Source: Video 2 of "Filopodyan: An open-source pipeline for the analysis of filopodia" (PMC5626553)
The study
The authors build Filopodyan, a Fiji and R software tool that outlines filopodia (thin, finger-like cell protrusions) in time-lapse movies, tracks them and measures their shape, movement and fluorescence. They try it on several cell types.

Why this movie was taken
It is a test of the software on cells inside a living animal. It shows terminal tracheal cells in a Drosophila embryo selected at the end of stage 16, genotype btl-Gal4 UAS-Cherry-CAAX, with no other treatment described. The only marker is membrane-targeted mCherry, shown in a false-colour intensity scale. Software outlines are drawn on top: cell body magenta, protrusions cyan, bases orange/yellow, tips green; the numbers appear to be track labels. Single panel; each frame is a maximum projection of 7–10 confocal sections (0.5 or 0.7 µm apart), taken every 15 s. The printed clock (min:s) runs from 00:00 to 04:45. Scale bar probably 5 µm, as in the matching figure; not stated for the movie.

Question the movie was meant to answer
How well do the software outlines and tracks follow the protrusions of these cells, and how do the protrusions change over time?

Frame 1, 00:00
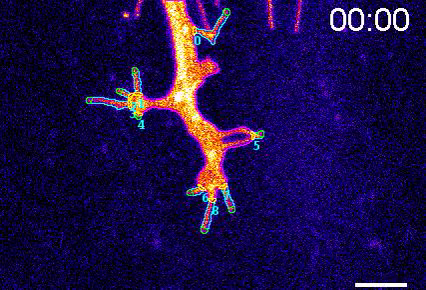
A terminal tracheal cell holds out a branched process tipped with filopodia, the exploratory fingers it uses while building fine airways. From other work, FGF (Branchless) from target tissues activates the receptor Breathless on these cells. This raises the actin bundler Singed (fascin), which organises actin in the filopodia (PMC4111555). The lumen inside the cell grows along with it and is formed by the end of stage 16 (PMC7661041), but gas fills the airways only just before hatching (PMC4736026). Filopodia lengthen when actin assembly at their tips outpaces rearward flow and disassembly, and shorten when that balance reverses. Here btl-Gal4 drives mCherry-CAAX, which marks membrane, so actin and FGF signalling are not reported.

The cell is already polarised and branching. Its thick stalk is brightest, probably because more membrane is stacked in the projection, perhaps including lumen membrane. Thin filopodia cluster at the distal end and at the tip of one side branch; the longest reach about 4–5 µm if the bar is 5 µm. A blunt lateral bulge could be a nascent or a withdrawing branch. Near protrusion 5, two thin processes meet or overlap in projection, and the software counts most of this loop as cell body. Two separate thin processes of unknown origin reach in from the image edge.

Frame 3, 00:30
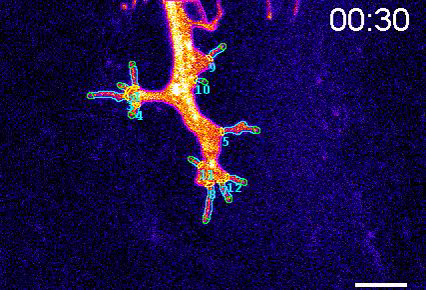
The cell is rapidly remodelling its exploratory membrane while the stalk and side branch hold their form. The blunt lateral bulge sends out filopodium 9, about 1.7 µm long by 00:30 if the bar is 5 µm, and narrows around its base; short protrusion 10 appears just below. This favours an active site over a simply withdrawing branch, probably with local actin assembly bundling into a finger, though nothing here reports actin. At the growing tip, filopodium 6 shortens and disappears while 11 and 12 emerge from shoulders that had just widened. Filopodium 8 persists, so turnover is local to each finger.

The loop near protrusion 5 closes into one process with a swelling where a limb had bent. One limb either zippered onto the other or retracted into it, and the projection cannot separate these. The end of this process does not advance and even slips back slightly, so track 5's sudden lengthening is reclassification. Track 0 also drops out although its process remains, probably because its limb now reaches the image edge; the neighbouring process already met it at the bend while it was still tracked.

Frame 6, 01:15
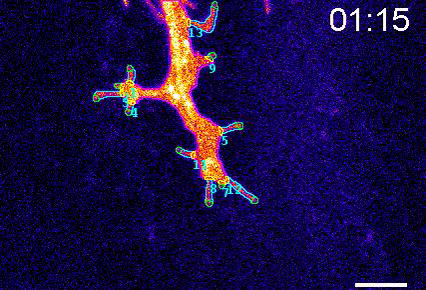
The cell is in a mostly retractive phase, redistributing its filopodia without advancing the branch. At the growing tip, 12 lengthens from about 1.6 to 3 µm within 15 s (if the bar is 5 µm), then slows and ends at 3.2–3.6 µm, while its neighbour 7 shrinks to a stub and 8 loses roughly a third of its length. Such fast, opposite behaviour fits a separate actin balance in each finger, perhaps with neighbours sharing limited membrane or assembly factors. Filopodium 11 also grows early, then pulls back as the shoulder beneath it flattens. On the side branch, 1 and 3 shorten too, 3 by about 1 µm.

Filopodium 5 changes little until the last 15 s, when it drops from about 3.2 to 2 µm, suggesting an abrupt switch to disassembly or lost adhesion. Filopodium 10 vanishes and 9 shortens to a stub as the lateral bulge narrows, apart from a brief swelling of its lower flank at 01:00. The earlier reading of an active branch site is therefore weakened.

Track 13 is not a newly made finger: the software now outlines an existing bent process whose loop has opened and whose end has come into view.

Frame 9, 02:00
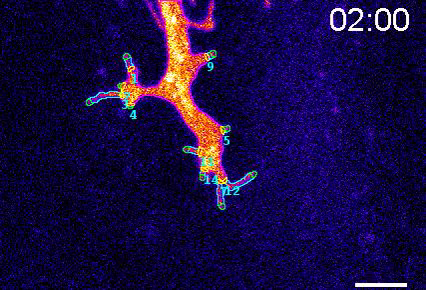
The cell is swapping which filopodia explore, with little forward movement of the branch. At the growing tip, filopodium 7 is rescued: the stub regrows steadily to about 2.3 µm (if the bar is 5 µm). Its actin balance probably switched back to assembly. Filopodium 8 collapses, mostly within the first 15 s, and the tip narrows toward 7 and 12. Track 14 may be 8's remnant or a new finger from a shoulder that bulged just before.

Filopodium 12 keeps its reach but kinks, and its distal part then points back toward the stalk. It may be pivoting or buckling against surrounding tissue. A faint second end near the bend at 01:45 also allows a side-sprout replacing the old tip.

Filopodium 5 keeps shrinking to a stub, confirming sustained withdrawal. On the side branch, 1 and 3 lengthen as 4 shrinks; 1's growth is under-measured because its thickened base is now counted as body.

The lateral bulge tapers to a cone but holds its tip, so withdrawal has stalled. Track 13 ends although its process remains, now reaching the image edge.

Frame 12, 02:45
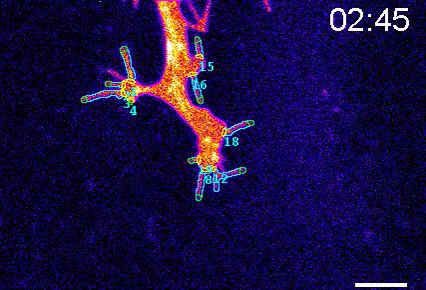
The cell has switched from mostly withdrawal to renewed outgrowth, reusing sites that had just been retracting. The lateral bulge broadens and sends out 15 from its end, replacing 9's stub, and 16 from its lower flank. Filopodium 16 reaches about 2.6 µm within 30–45 s (if the bar is 5 µm), restoring the earlier reading of an active site. Filopodium 5's stub merges into a rounded swelling, from which 18 then extends to about 2.7 µm. Local actin regulators or adhesions probably persist there and restart assembly.

At the growing tip, 8 regrows from 14's position, consistent with 14 being its remnant, while 11 disappears. The narrow end carrying 7 and 12 pulls back roughly 1 µm, so exploration increases without branch advance. Track 7 ends although its process remains, because the software joins it with 12 as one fork.

The side branch also adds fingers; 1 extends, but a dim new one of about 2 µm is left unoutlined.

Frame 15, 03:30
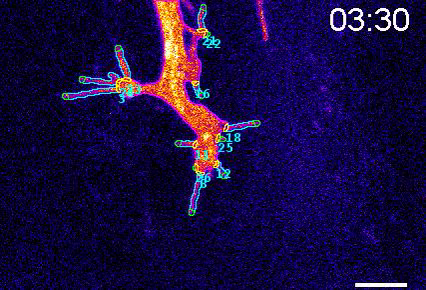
The cell is now lengthening a selected few filopodia and pruning others, still with little net branch advance. At the growing tip the 7/12 fork collapses: 12 loses nearly half its length by 03:00 and ends as a stub of about 1 µm, while the limb tracked as 20 vanishes. Filopodium 8 instead extends steadily from about 2.9 to 3.9 µm (if the bar is 5 µm), so leadership has probably passed to it. A finger tracked as 11 regrows to nearly 2 µm.

On the side branch, the middle finger gains about 2.5 µm, fastest at first, and 3 about 1.8 µm; the dim finger shrinks. Track 3's base jumps to the thin neck at 03:00–03:15, falsely counting the whole branch end as filopodium.

Filopodium 15 reaches the bent process above by 03:00, touching or overlapping it, and becomes "body"; 21 is that process's existing limb. Filopodium 16 shortens by tip withdrawal, but mainly because the lateral bulge spreads along the stalk over its base. The bulge reaches no farther outward, so its membrane is being redistributed rather than a branch growing out.

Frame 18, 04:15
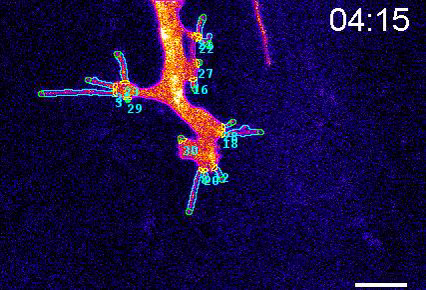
The cell is building broad membrane onto a site first explored by filopodia, while concentrating long reach in one finger. At the growing tip, filopodium 11 shortens as 26 extends just below it by 03:45. A lobe then fills the gap between them, reaching about 1.6 µm sideways by 04:15 (if the bar is 5 µm). Branched actin probably drives this webbing; it could begin a side branch, but forward advance remains negligible. Filopodium 8 surges by nearly 1 µm to about 4.7 µm at 03:45, holds for 15 s, then withdraws to about 4.1 µm, so its lead ends.

On the side branch, 3 extends steadily, about 0.8 µm per 15 s, to roughly 7 µm, suggesting sustained tip assembly; the middle finger slips back and the dim one disappears. Filopodia 18 and 25 converge, possibly zippering, and track 25 ends by 04:00; the joined finger, with a swelling along it, then lengthens to about 3.8 µm.

The lateral bulge narrows and 16 becomes a stub, so this site is quietening. The separate, unoutlined process of unknown origin, back in view from the image edge, lengthens about 2.4 µm, mostly after 03:45.

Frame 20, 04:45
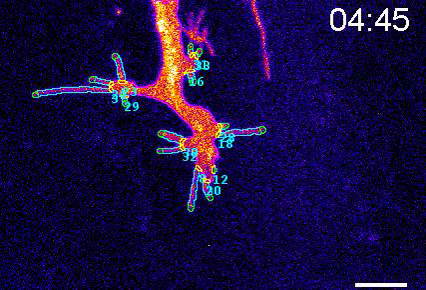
The cell is resolving the broad lobe at its growing tip into two filopodia. By 04:30 a thick upper finger and a thinner lower one, 32, project from its corners. By 04:45 30 and 32 are each about 2.2 µm (if the bar is 5 µm), while the web between them has not advanced. Branched actin probably gave way to bundles, so my nascent side-branch idea is weakened, though a branch could still form there. The narrow tip moves forward about 1 µm, mostly by 04:30, and 20 regrows to 1.7 µm as 12 nearly vanishes and 8 shortens slightly.

On the side branch, 3 nearly stops lengthening and the middle finger shortens; at 04:30 track 3 again swallows the branch end. The thin link between the lateral bulge and the bent process breaks, favouring contact or overlap over fusion. The bulge keeps short fingers, whereas the bent process spreads several but loses its outline. The separate process extends steadily by another 1.4 µm.

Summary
This terminal tracheal cell samples its surroundings with filopodia while its branched shape stays largely fixed. From other work, Branchless/FGF guides these cells through Breathless and actin; here only membrane is labelled. Each finger probably lengthens or shrinks with its own balance of actin assembly and loss. Until about 01:15 retraction dominated, although 12 lengthened quickly. By 02:00, 7 had regrown while 8 collapsed and 5 shrank to a stub. By 02:45 outgrowth resumed from sites that had been retracting: 8 regrew, 18 arose at 5's swelling and 15 and 16 arose from the lateral bulge. From 03:30 growth concentrated in a few fingers. Filopodium 3 reached about 7 µm by 04:15 (if the bar is 5 µm), then nearly stopped; 8 peaked near 4.7 µm at 03:45–04:00 and then withdrew below 4 µm. A lobe near the tip became two fingers by 04:45. Measured from the side-branch junction, the main tip pulled back until about 02:45, then partly recovered, ending with no net advance. The lateral bulge never grew outward. The whole cell also shifted by over 1 µm, so absolute tip positions mislead.

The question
The movie answers partly. The software follows isolated, straight filopodia well: outlines fit 8, 12 and 3 at 01:15, and 8 and 18 at 03:30, and they capture growth and withdrawal. It fails where processes loop, touch, fork, thin or reach the image edge. At 00:00 the loop at 5 counts mostly as body; by 02:45, 7 and 12 are joined, a dim side-branch finger is missed and the bent process is lost. At 03:00–03:15 and 04:30 track 3 swallows the branch end. Identity changes (8/14) break histories. Biologically, filopodia turn over within tens of seconds to minutes. Neighbours often change in opposite directions, yet withdrawal and outgrowth also come in loose cell-wide phases, so they may not be fully independent. None of this brought net branch advance. One short movie of one cell, without manual tracing, gives no error rate.

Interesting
1. Filopodia reappear at sites of earlier withdrawal, notably 5/18 and the lateral bulge. Actin regulators or adhesions may persist there. The recurrence is clear, but the cause is uncertain and chance is possible. Test: image Ena or an adhesion marker with membrane in many cells, comparing repeat initiation with randomised positions.

2. Filopodium 3 shortened by 01:15, then grew, with a pause around 02:15–02:45, to about 7 µm while its neighbours shrank late. It may be following a local FGF source or a favourable substrate, or competing for shared material. Confidence is high for the growth, low for guidance. Test: image Branchless-expressing cells alongside, move the source, or laser-ablate 3 and watch its neighbours.

3. A broad lobe became two filopodia between about 04:15 and 04:45. Branched actin may have been reorganised into bundles, as purified Arp2/3 networks can be with fascin (PMC2538570), or the fingers may have outgrown a stalled web. I am fairly sure of the shape change, unsure of the mechanism. Test: live actin imaging with Arp2/3 or Ena perturbation, followed longer to see whether a branch forms.

